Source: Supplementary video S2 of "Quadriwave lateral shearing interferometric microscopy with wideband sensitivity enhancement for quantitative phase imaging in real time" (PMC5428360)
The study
The authors build a label-free interferometric microscope in which two cameras, each behind a diffraction grating, record interferograms with different lateral shears. The two are combined by computer into one phase image, fast enough for live viewing. They test it on etched quartz and on blood cells.

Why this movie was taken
It is the live-cell demonstration. Unstained red blood cells in blood plasma, sandwiched between two cover glasses, are imaged in transmission with a red LED (623 nm) and 100x oil-immersion objectives (NA 1.4). No drug treatment is mentioned and the donor species is not stated. There is a single panel. Colour is not fluorescence: it shows optical path difference, which depends on cell thickness and refractive index, from 0 nm (black) through red and yellow to 120 nm (white). The printed clock runs from 0 to 20 s over 300 frames, about 15 frames per second (the matching figure covers 15 s). No scale bar is shown.

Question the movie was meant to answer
What do the individual red blood cells do over these seconds, in position, shape and optical path difference?

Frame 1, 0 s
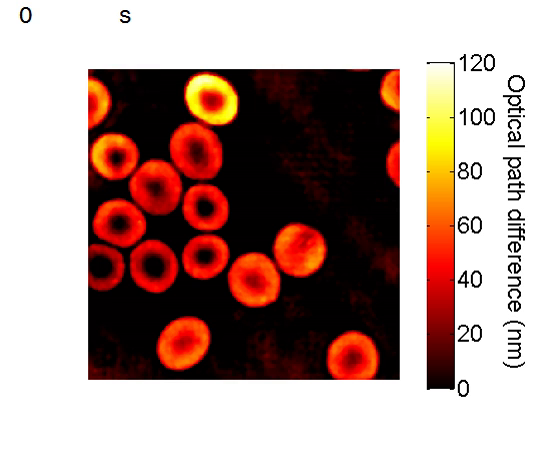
These are red blood cells lying in their own plasma between two cover glasses. A mammalian red cell has no nucleus: it is a bag of concentrated haemoglobin enclosed by a lipid bilayer tethered to an elastic spectrin–actin network. Excess membrane area over volume lets it take the biconcave disc shape, bend through capillaries and recover. Haemoglobin raises the refractive index above that of plasma, so optical path difference reports thickness multiplied by that index contrast, roughly the haemoglobin mass along each light path. The movie asks whether individual cells drift, rotate, deform or change this profile over seconds.

At the start, most cells lie flat as discocytes, with rims around 40–65 nm and lower centres. The dimples vary: several cells, mostly the smaller ones, read almost zero at the centre, while others are shallow. A true zero is unlikely, because human red cells average an index of 1.394 [PMC3416845], so even a micrometre-thick centre should add tens of nanometres; the baseline probably exaggerates those dimples. One cell has a rim near 90–110 nm, yet its centre, near 27 nm, matches those of other shallow discs. Its excess therefore lies mainly in the rim, which is probably thicker, more haemoglobin-rich, or both. Another, at the end of the chain, lacks a central dimple and carries uneven ridges, perhaps a folded or tilted disc. Neighbours sit edge to edge or nearly so rather than face to face in rouleaux, probably because the gap is shallow. Motion cannot be judged yet.

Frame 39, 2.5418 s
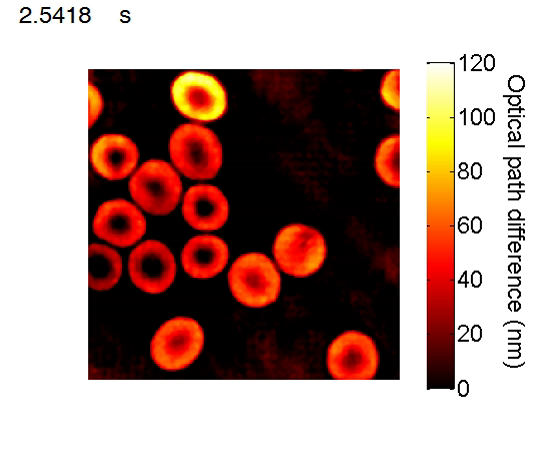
The plasma is probably creeping slowly between the glasses, carrying only the cells free to move. Red cells have no motility machinery, yet the high-path-difference cell slides about a quarter of its diameter past its neighbour. The isolated cell below the cluster, the cell leaving at one edge and the one entering at the opposite edge all shift the same way. That shared, steady direction points to flow rather than Brownian jitter.

The clustered discocytes, the ridged cell and its partner barely move, so stage drift cannot explain it. They are probably held by weak adhesion to glass, neighbour contacts or a tight gap; one cell low in the cluster shifts only slightly.

The sliding cell's long axis also turns modestly, perhaps from shear or drag against its neighbour. Its thick rim and shallower centre travel with it, so the high path difference belongs to the cell. No dimple clearly opens or closes, and the ridges persist, suggesting a stable fold or tilt on this timescale.

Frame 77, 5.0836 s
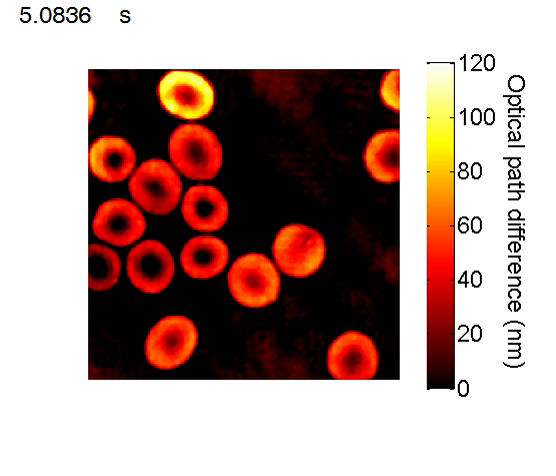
The plasma keeps creeping at about the same pace, and attachment differs from cell to cell. The thick-rimmed cell slides another quarter diameter past its neighbour, and the cell entering at the far edge advances similarly, exposing more of its dimple. The isolated cell below the cluster covers only about an eighth of its diameter in the same direction, probably because it rides closer to a glass wall or drags weakly on it.

Two cells near the far edges, with no visible contact with neighbours, stay put. Contact is therefore not required for holding; adhesion to glass or a tight gap is the likelier anchor.

The sliding cell neither drags nor dents the discocyte it passes, so any bond between them is weak. It keeps turning the same way by about 5°, probably from shear. The small outer cell of the cluster begins to move, by under a tenth of its diameter, with the rim on its outer side still reading higher than the side facing the cluster, as at the start. The isolated cell's dimple reads several nanometres deeper than before while its rim changes little, so slight bending or tilt is possible. The ridges hold.

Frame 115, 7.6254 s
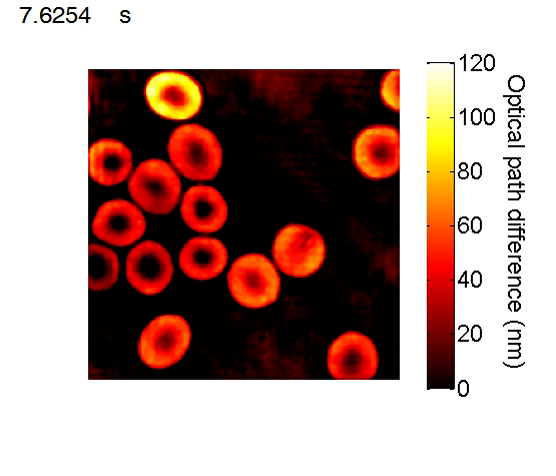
The plasma still carries the loosely held cells at a steady pace: the thick-rimmed cell and the one entering at the far edge each travel nearly another quarter diameter. The thick-rimmed cell also turns a further 5–8°. The entering cell now shows nearly its whole profile, a biconcave disc whose dimple reads low, near 15 nm against a rim near 67 nm. The isolated cell below the cluster again covers only about an eighth of its diameter; this persistent lag fits continuous drag near a glass wall better than sticking and release.

The small outer cell of the cluster creeps about another tenth of its diameter toward the edge of view. Both sides of its rim read lower, the raised outer side by about 10 nm and the side facing the cluster by about 7 nm. A joint fall is not what a settling tilt alone would give, so a baseline shift at the field edge is likelier than haemoglobin loss. The stationary corner cell's rim and centre also fall together by several nanometres.

Two small cells low in the cluster shift by a few hundredths at most, so their hold may yield slightly. The upper one also shows its slightly long axis turned by about 20° since the start, so a cell can pivot or adjust its outline without leaving its place. The ridged cell and its partner stay fixed, and the ridges persist, so passive transport still dominates over shape change.

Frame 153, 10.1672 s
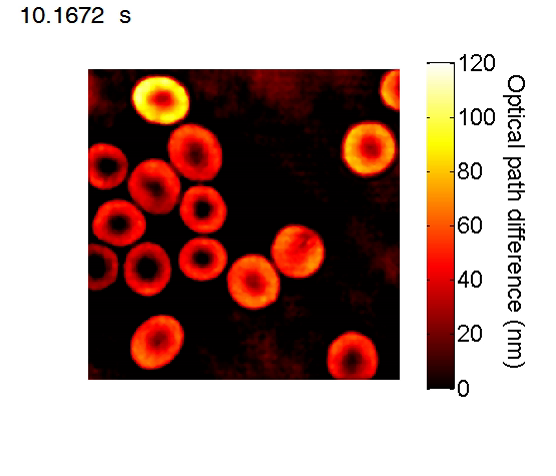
The plasma keeps carrying the loosely held cells. The thick-rimmed cell advances almost another quarter diameter without turning clearly, and the isolated cell below the cluster covers about a seventh. The entering disc covers about a fifth, along a slightly different heading, so flow around the anchored cells is probably not uniform.

Once fully in view, the entering cell reads roughly 6 nm higher in its rim and 10 nm higher in its dimple, while its outline and biconcave profile persist. A red cell cannot make haemoglobin, and a rise in both places is unlikely from bending. The small outer cell, moving another eighth of its diameter and now cut by the edge of view, reads much lower all round, and the stationary corner cell's rim and centre stay several nanometres lower than earlier. Opposite trends in cells at different edges make a shifting baseline there the likelier cause.

The ridged cell and its partner may creep by a few hundredths of a diameter, while the cluster's two upper discs hold still. The ridges persist, so no cell shows convincing deformation.

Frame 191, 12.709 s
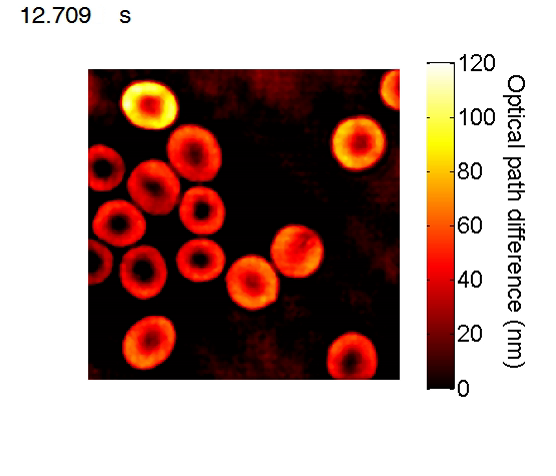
The plasma flow is probably beginning to work the most weakly held cells of the cluster loose. The lowest discocyte, which had shifted only by hundredths of a diameter per interval, now moves about a tenth along the flow. The partly hidden cell beside it, which had only crept, jumps about an eighth further out of view on a different heading, and the small outer cell moves about an eighth too. The disc between these cells stays put, as does the corner cell, so adhesion or confinement must differ between close neighbours. A gap remains between the lowest discocyte and the partly hidden cell, so neither is seen pushing the other; a local change in flow could have moved both. The ridged cell, its partner and the cluster's upper discs creep only slightly.

The thick-rimmed cell and the entering disc each cover about a fifth of a diameter, but their headings converge, supporting non-uniform flow around anchored cells. The isolated cell covers about a sixth, its pace having risen slowly; wall drag may be easing, or the flow reaching it may be faster.

The thick-rimmed cell's dimple becomes more angular and reads about 5 nm higher for part of the interval, while its rim and outline persist. This could be subtle membrane bending or a change in tilt, although residual phase error is possible. The ridges remain.

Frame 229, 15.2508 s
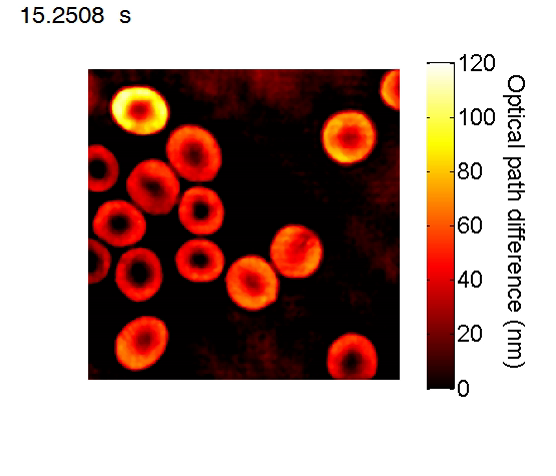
The plasma flow keeps drawing the lowest discocyte away from the cluster. It slides about another tenth of a diameter, gradually rather than in one jump, and the gap to its neighbour on the upstream side widens. The cell does not stretch into a teardrop or trail a visible tether, so its hold is probably weak adhesion or wall friction. The small outer cell moves about an eighth of a diameter, while the discocyte between these two stays put, again pointing to cell-by-cell differences in attachment. The partly hidden cell returns to a slow creep, so its earlier jump was not the start of steady release.

The thick-rimmed cell and the entering disc each cover about a fifth of a diameter, still on converging headings. The isolated cell covers about a seventh, so its earlier gain in speed has not continued, weakening the idea that wall drag was easing.

The thick-rimmed cell's dimple becomes less angular, unevenly, and its centre falls from about 36 nm back to 28 nm while the rim holds. The earlier change was therefore transient. A brief membrane movement or tilt remains possible, as does phase error; the frames do not separate them. The ridged cell and its partner barely move, and the ridges persist.

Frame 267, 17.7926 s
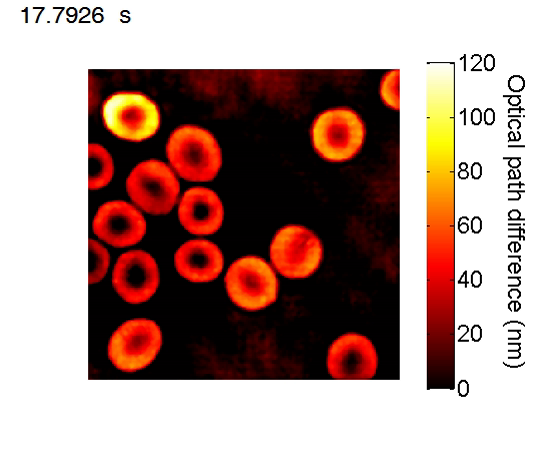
The plasma keeps sorting the red cells by how firmly each is held, and nothing suggests that they are now reorganising or changing shape. The thick-rimmed cell and the entering disc each cover about another fifth of a diameter on still-converging headings, and the isolated cell about an eighth. The thick-rimmed cell's pace has barely changed as it moves clear of the discocyte it slid past, so contact with that neighbour was probably never an important source of drag.

The lowest discocyte moves a little under a tenth of its diameter and the small outer cell about a tenth, while the discocyte between them stays put. The lowest cell's upstream neighbour creeps by only a few hundredths, so its hold is firmer but perhaps not absolute.

The entering disc's rim stays within about 1 nm as it moves inward, and its outline and dimple persist. Its reading is therefore steadier here than while it was crossing the edge of view, which fits a baseline that is least reliable at the field edge. The ridged cell and its partner remain essentially anchored, ridges intact.

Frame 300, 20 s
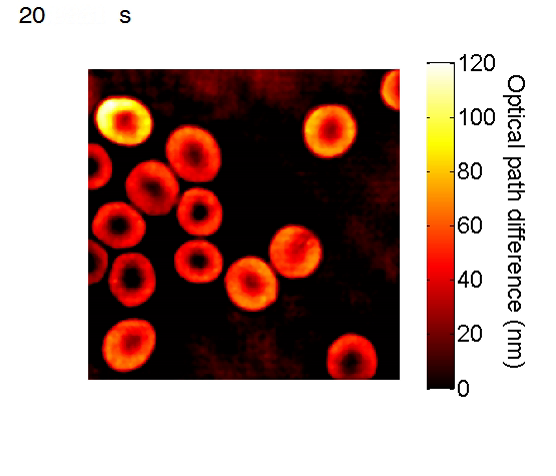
The plasma is still carrying the loosely held red cells, and the system ends as it began, with passive transport of cells that largely keep their shapes. In this slightly shorter interval the thick-rimmed cell and the entering disc each cover about a sixth of a diameter on converging headings, and the isolated cell about a tenth. The flow may be easing slightly.

The lowest discocyte slides almost another tenth, still without marked stretching. Its upstream neighbour, the discocyte above it and the small outer cell move only a few hundredths, while the ridged cell, its partner and the corner cell are essentially fixed. Adhesion or confinement therefore probably sets each cell's mobility, though the movie cannot distinguish them.

Over 20 s the thick-rimmed cell travels more than one and a half diameters with its high path difference intact, as expected if membrane and haemoglobin move together. The ridges and most dimples also persist. That persistence does not test membrane flicker, which is a faster and smaller motion; no flicker can be picked out by eye, and these frames cannot rule it out.

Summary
Red blood cells are haemoglobin-filled bags whose spectrin-supported membrane usually holds them as biconcave discs. They cannot propel themselves, so slow plasma flow most likely moves the loosely held cells, while adhesion or confinement between the glasses holds others. Over 0–20 s the thick-rimmed cell travels about 1.7 diameters. It passes its neighbour and curves around the cluster, turning by about 25° in the first 10 s and slowing by roughly a fifth near the end. A second disc, its edge already in view at 0 s, is wholly visible by 10 s and continues in the same general direction. The isolated cell below the cluster follows at roughly half to two-thirds of their speed. The small outer cell starts moving after about 2.5 s and slides partly out of view. The lowest discocyte barely moves before about 10 s, then slides away about three times faster, without marked stretching. Its upstream neighbours creep by under a fifth of a diameter; the nearer one's slightly long axis turns by about 40°. The ridged cell, its partner and the upper discs shift by less than a tenth of a diameter. Corner cells and one disc in the cluster stay fixed, so this is not stage drift. Most discs keep their shape, and the ridges persist.

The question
The movie answers this partly. Position is clear: comparing 0, 5, 10, 15 and 20 s shows cells travelling, creeping or remaining almost fixed, in a shared general direction that indicates passive transport. Shape is fairly clear at this resolution: outlines persist, with turning of the thick-rimmed cell, reorientation of one small disc and small dimple changes, but no convincing large deformation. Optical path difference is less certain. The thick-rimmed cell keeps its high rim, near 90–110 nm, throughout, although its centre rises by about 10 nm around 11 s and returns by 15 s. The entering disc rises by about 10 nm in the rim and more in the dimple between 5 and 10 s, then changes little. The small outer cell falls sharply as it reaches the field edge, and the stationary lower corner cell loses about 15 nm in rim and centre alike. A shifting baseline probably explains much of this, so nanometre-scale thickness changes remain unresolved.

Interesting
The lowest discocyte speeds up at about 10–11 s, just as the partly hidden cell beside it jumps by an eighth of a diameter without visible contact. Weak adhesion may be yielding, or local flow may have changed; two cells moving together slightly favours flow. The acceleration is clear, its cause is not. Tracer beads, with coated versus bare glass, would separate these.

The thick-rimmed cell has a rim about twice as high as its neighbours', with an ordinary disc outline and a centre like those of other shallow discs. Its rim could be thicker, its haemoglobin more concentrated, or both. The difference is convincing, but its meaning is uncertain. Imaging the same cell in two isotonic media of different refractive index would separate thickness from index, and absorption imaging near 415 nm would measure haemoglobin.

The isolated cell's dimple deepens by about 10 nm in the first 6 s, while its rim changes less. From about 10 s it moves off-centre, toward the trailing side, with a higher rim opposite. Shear may be tilting or bending the cell, but I have low confidence because baseline error could contribute. Reversing a controlled flow should move the dimple to the other side if shear is responsible; tomography would distinguish tilt from bending.

